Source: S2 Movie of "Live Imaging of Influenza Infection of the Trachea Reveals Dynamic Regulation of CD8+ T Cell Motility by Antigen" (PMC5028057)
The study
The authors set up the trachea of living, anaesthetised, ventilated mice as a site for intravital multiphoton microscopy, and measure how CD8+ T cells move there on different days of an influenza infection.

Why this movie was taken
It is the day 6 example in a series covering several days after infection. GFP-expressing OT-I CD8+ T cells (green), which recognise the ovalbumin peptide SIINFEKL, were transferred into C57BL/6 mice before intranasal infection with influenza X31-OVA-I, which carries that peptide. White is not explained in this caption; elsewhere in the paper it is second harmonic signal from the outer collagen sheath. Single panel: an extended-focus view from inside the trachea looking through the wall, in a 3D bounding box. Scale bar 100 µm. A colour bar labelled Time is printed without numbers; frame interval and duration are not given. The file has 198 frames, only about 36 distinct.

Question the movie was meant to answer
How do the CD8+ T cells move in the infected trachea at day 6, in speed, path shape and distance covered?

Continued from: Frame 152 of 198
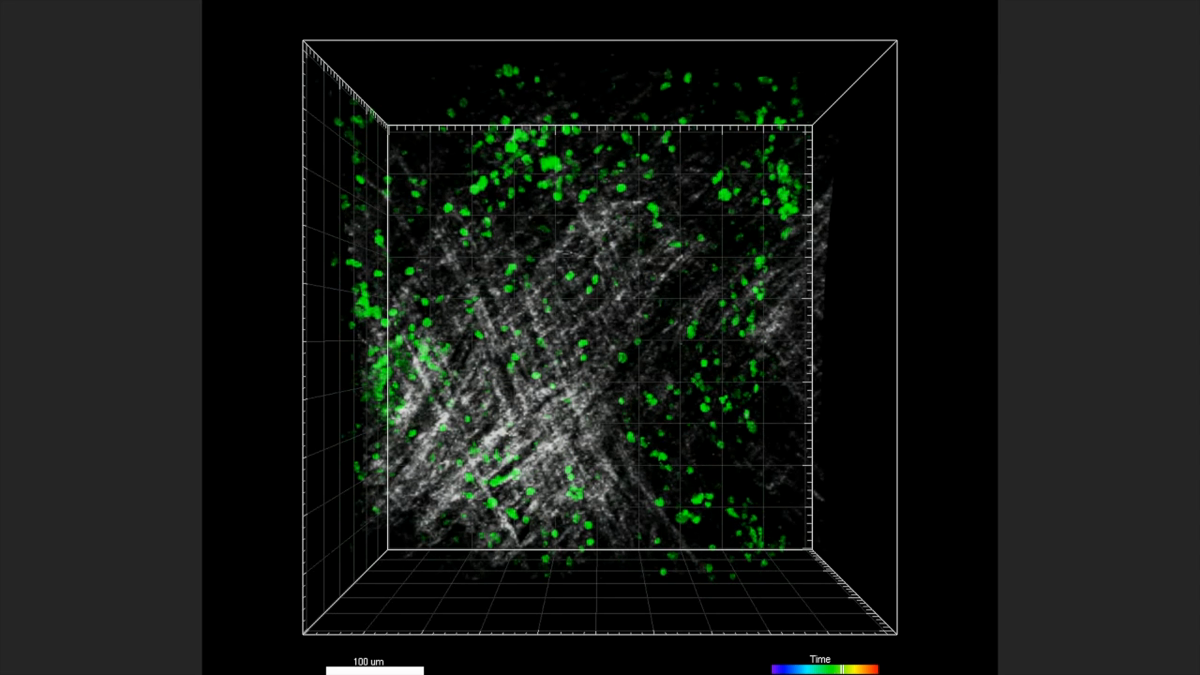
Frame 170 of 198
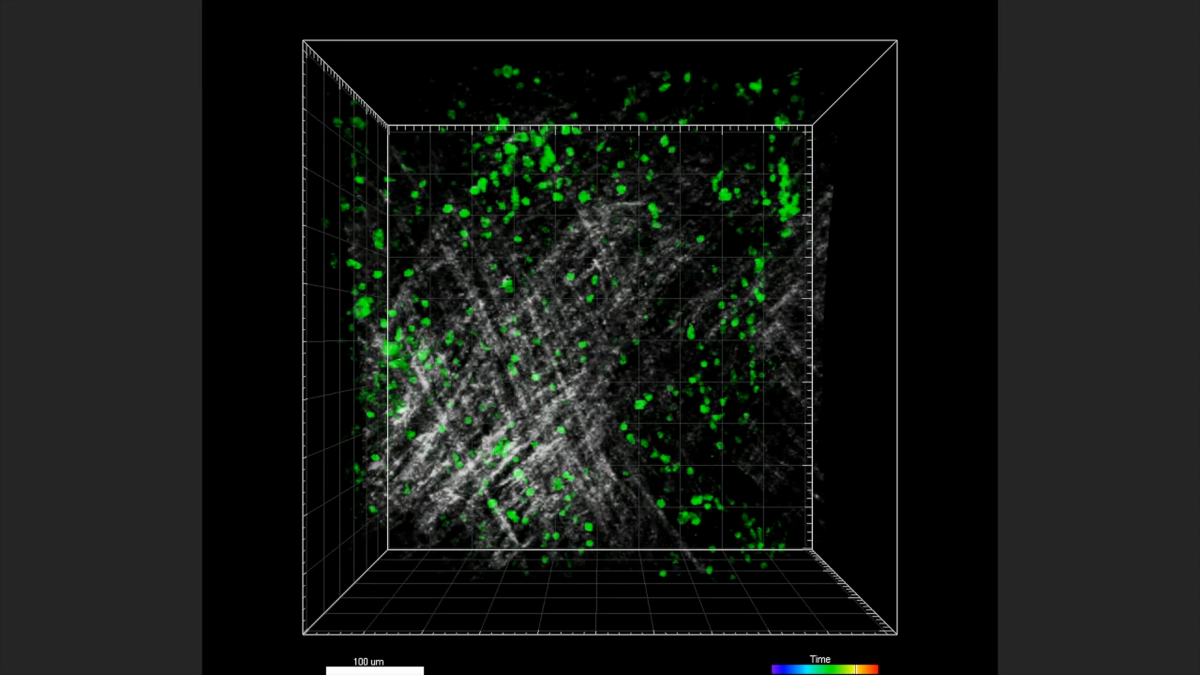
The effector T cells still gather and separate locally, and even long-lasting groups are now remodelled. The bright knot in the upper crowd, steady for most of this interval, stretches into a chain in the last step, so its cells are probably held together loosely. Several bright, mostly round cells also appear in the strip between that crowd and the collagen, which had been nearly empty, and change place by 10-20 µm from step to step. They may have come from the crowd or from another depth. Across the brightest fibres, the 25-30 µm elongated body breaks early into short pieces, which favours cells in file. A compact patch then forms nearby, perhaps from the same cells. The second group strings out, then draws in again, and lies roughly 70 µm from the patch at the end.

At the side wall, one irregular column rounds into a dense clump. Below it, the diffuse group becomes brighter at one end as the rest fades.

Many single cells over the collagen still hold. At the site of the row's faded outer cell, signal returns clearly by mid-interval and weakens again, which fits a cell shifting in depth or shape, or a replacement. Intermittent adhesion or antigen contact, alternating with actin-driven crawling, could explain this turnover. Collagen detail also sharpens in the last step, so a small focal shift may exaggerate the late changes.

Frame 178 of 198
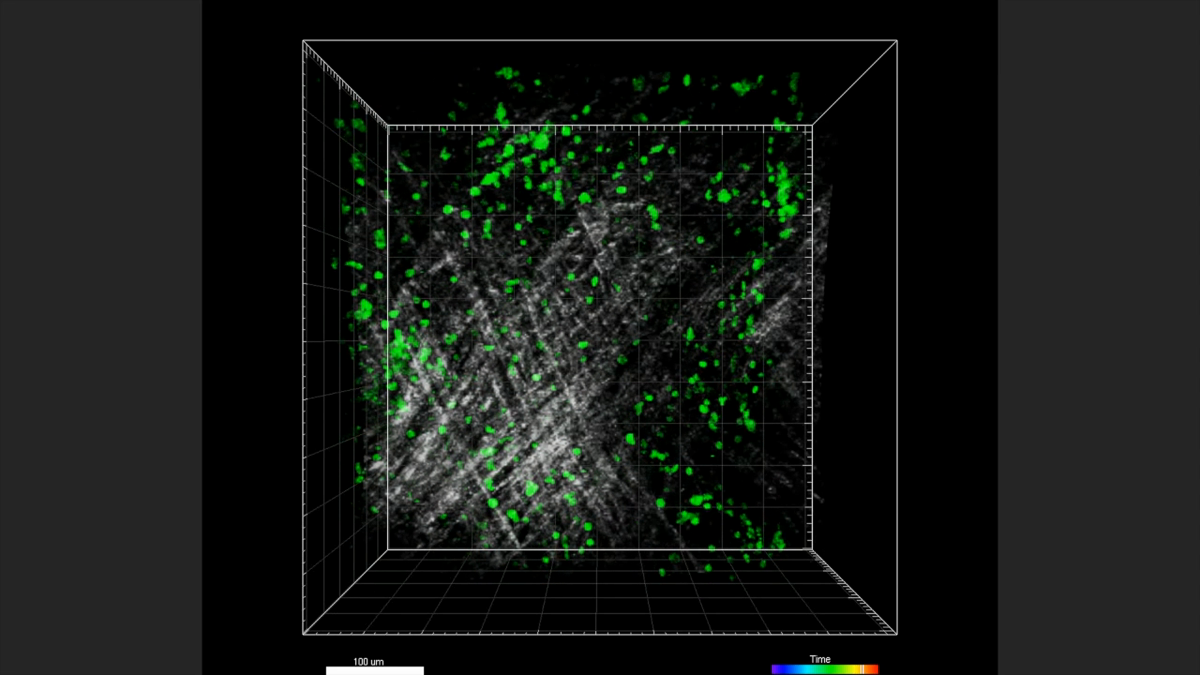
The effector T cells keep turning over within groups, whose sites outlast their arrangement. The upper crowd's chain breaks up, then a compact knot forms near its upper end while neighbours line up into an elongated group closer to the collagen. This supports loose, reversible contact between its cells. Across the brightest fibres, the patch that had regrouped breaks early into small bodies, ending as a loose string. Close by, several scattered bodies draw into one compact spot around a round cell that has held that place since the first frame, so once more movers collect at a holder. The dense side-wall clump also loosens, mainly in the second step.

Many single cells over the collagen, including the two inner row cells, stay within about a cell diameter, so tissue drift cannot explain the exchange. Just beyond the fibres, a bright body fades in place and stays dim, probably moving through depth. A holder that has found antigen could keep neighbours through local chemokine, or the cells may share one target, but neither is labelled, and chance meeting is possible. Collagen detail changes too, so a focal shift may contribute to the fading and apparent regrouping.

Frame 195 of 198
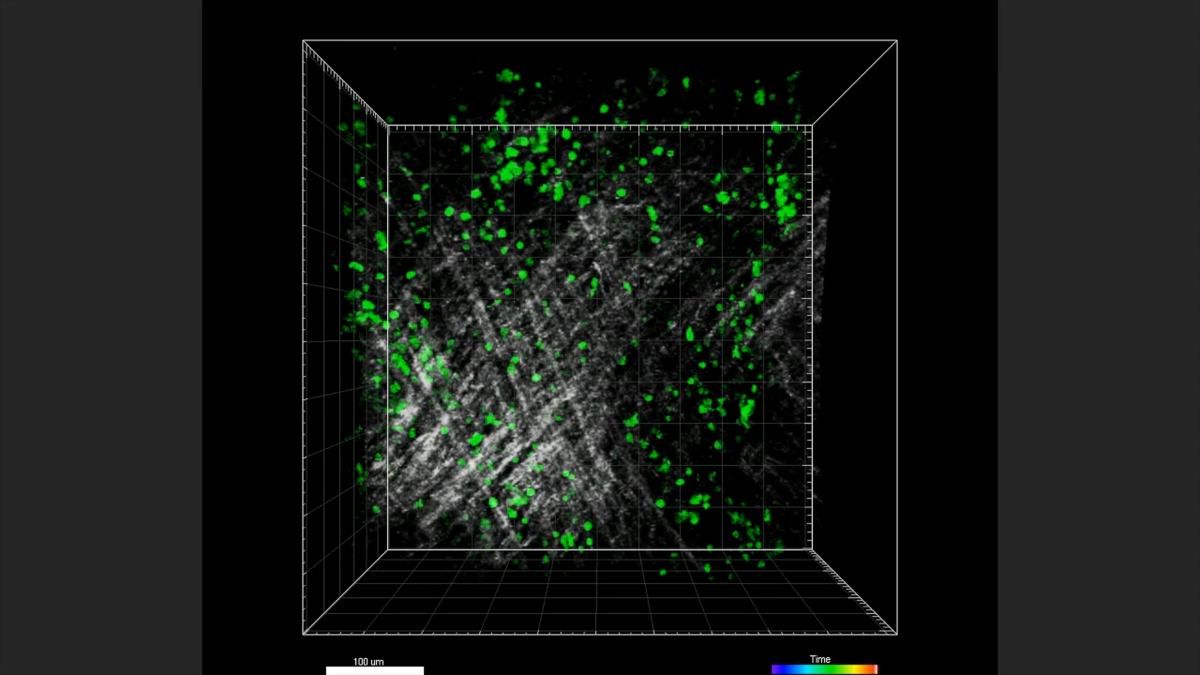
The effector T cells end the sequence as they have behaved throughout: most hold position while a minority gathers and separates over short distances. About three quarters of the GFP bodies now shift less than 3 µm between successive images. In the low-collagen side, several small bodies draw together early into one compact mass, which later lengthens to roughly 30 µm, too long to be confidently one T cell. The side-wall group condenses into a dense clump by mid-interval, then loosens in the last step. Over the collagen, the recently formed compact spot lengthens and breaks up, leaving the round cell it had formed around in its old place, while another group gathers about 75 µm away. Bright cells continue to cross the strip below the upper crowd, whose elongated group shortens and regroups.

The two inner row cells and many single cells over the collagen stay put, so drift cannot account for this turnover. At the outer end of the row a bright cell is present again by mid-interval and then lengthens; it may be the earlier cell returning or another taking the site. Local actin-driven crawling with brief adhesion or antigen contact probably explains the exchange, although cells crossing the imaged depth may contribute. At day 6, this movie therefore suggests widespread arrest with confined, intermittent motion; without the frame interval, speed remains unknown.

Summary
The infected tracheal wall holds roughly two hundred visible virus-specific effector CD8+ T cell bodies in a field about 500 µm across, some crowded and some single. From other work, such cells are primed in draining lymph nodes, enter from blood and crawl by actin-driven motility, seeking infected cells that display their peptide.

From frame 62 to 195 (32 distinct images) most cells held. After removing a shared slide of the tissue, about 12-15 µm in all and mostly early, around 70% of bodies shifted less than 3 µm between successive images. The rest crawled, or appeared and vanished. Groups across the brightest fibres stretched and broke up (92-195); the upper crowd loosened (71), held a tight knot (118-165), then opened into a chain (170). One elongated cell crawled about 35 µm and slid past a stationary one (110-122). Others stopped: a newcomer settled beside a row cell (127), and moving bodies collected around holders (152, 178). Holding rose from just over half of bodies per step early on to about three quarters, in all regions. Intermittent adhesion or antigen contact could explain this, though neither is labelled, and movement through depth adds uncertainty.

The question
The movie answers this partly. Distance: the two inner row cells hold from 62 to 195, and of bodies that could be followed for eight or more images the median net displacement was about 6 µm, with one in ten above 18 µm and the furthest about 40 µm. Path shape: these tracks wander, with net displacement about a quarter of path length. Such tracking favours slow, isolated cells; the mobile minority made steps of roughly 5-15 µm per image, and longer jumps could not be matched. Speed is not given because no interval is readable here. The day 9 movie in the series has a clock, at about 76 s per image; if day 6 was taken at that rate, the sequence lasts about 40 min and moving cells travel at roughly 4-12 µm/min. That is an assumption, and depth is compressed.

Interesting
1. Sites outlast their arrangement: the upper and far-corner crowds persist from 62 to 195 while members regroup, and movers gather at holders (148-157, 174-182). Holders might be engaging antigen and retaining neighbours by chemokine. I am confident of the gatherings, not of the cause. Test with fluorescent reporter virus, calcium reporters and photoconversion of one holder.

2. Holders appear on the collagen, but a rotated view of the same field puts nearly all T cells in a band on the lumen side of the sheath, so the fibres seen here are unlikely to anchor them. The integrin CD49a prefers collagen IV, which underlies the epithelium (PMC5065200), and in lung memory T cells it aids movement whereas CD103 did not promote motility (PMC7917134); whether either acts in these day 6 effectors is unknown. High confidence in the location, low in any mechanism. Test with depth-resolved tracking and separate blockade of CD49a and CD103.

3. The population quiets during the recording: GFP patterns become more alike from image to image while collagen does not, so alignment is not the reason. The day 8 movie quiets similarly, so anaesthesia or imaging might contribute rather than antigen. Moderate confidence in the trend, low in cause. Test by restarting imaging after a pause or at a fresh site.

4. Holding may be reversible: the row's outer cell shifted away (92-110), crawled back and faded (135-152), and a bright cell stood at its site again by 187. It may be the same cell or another. Test with sparse labelling and deeper, faster stacks.

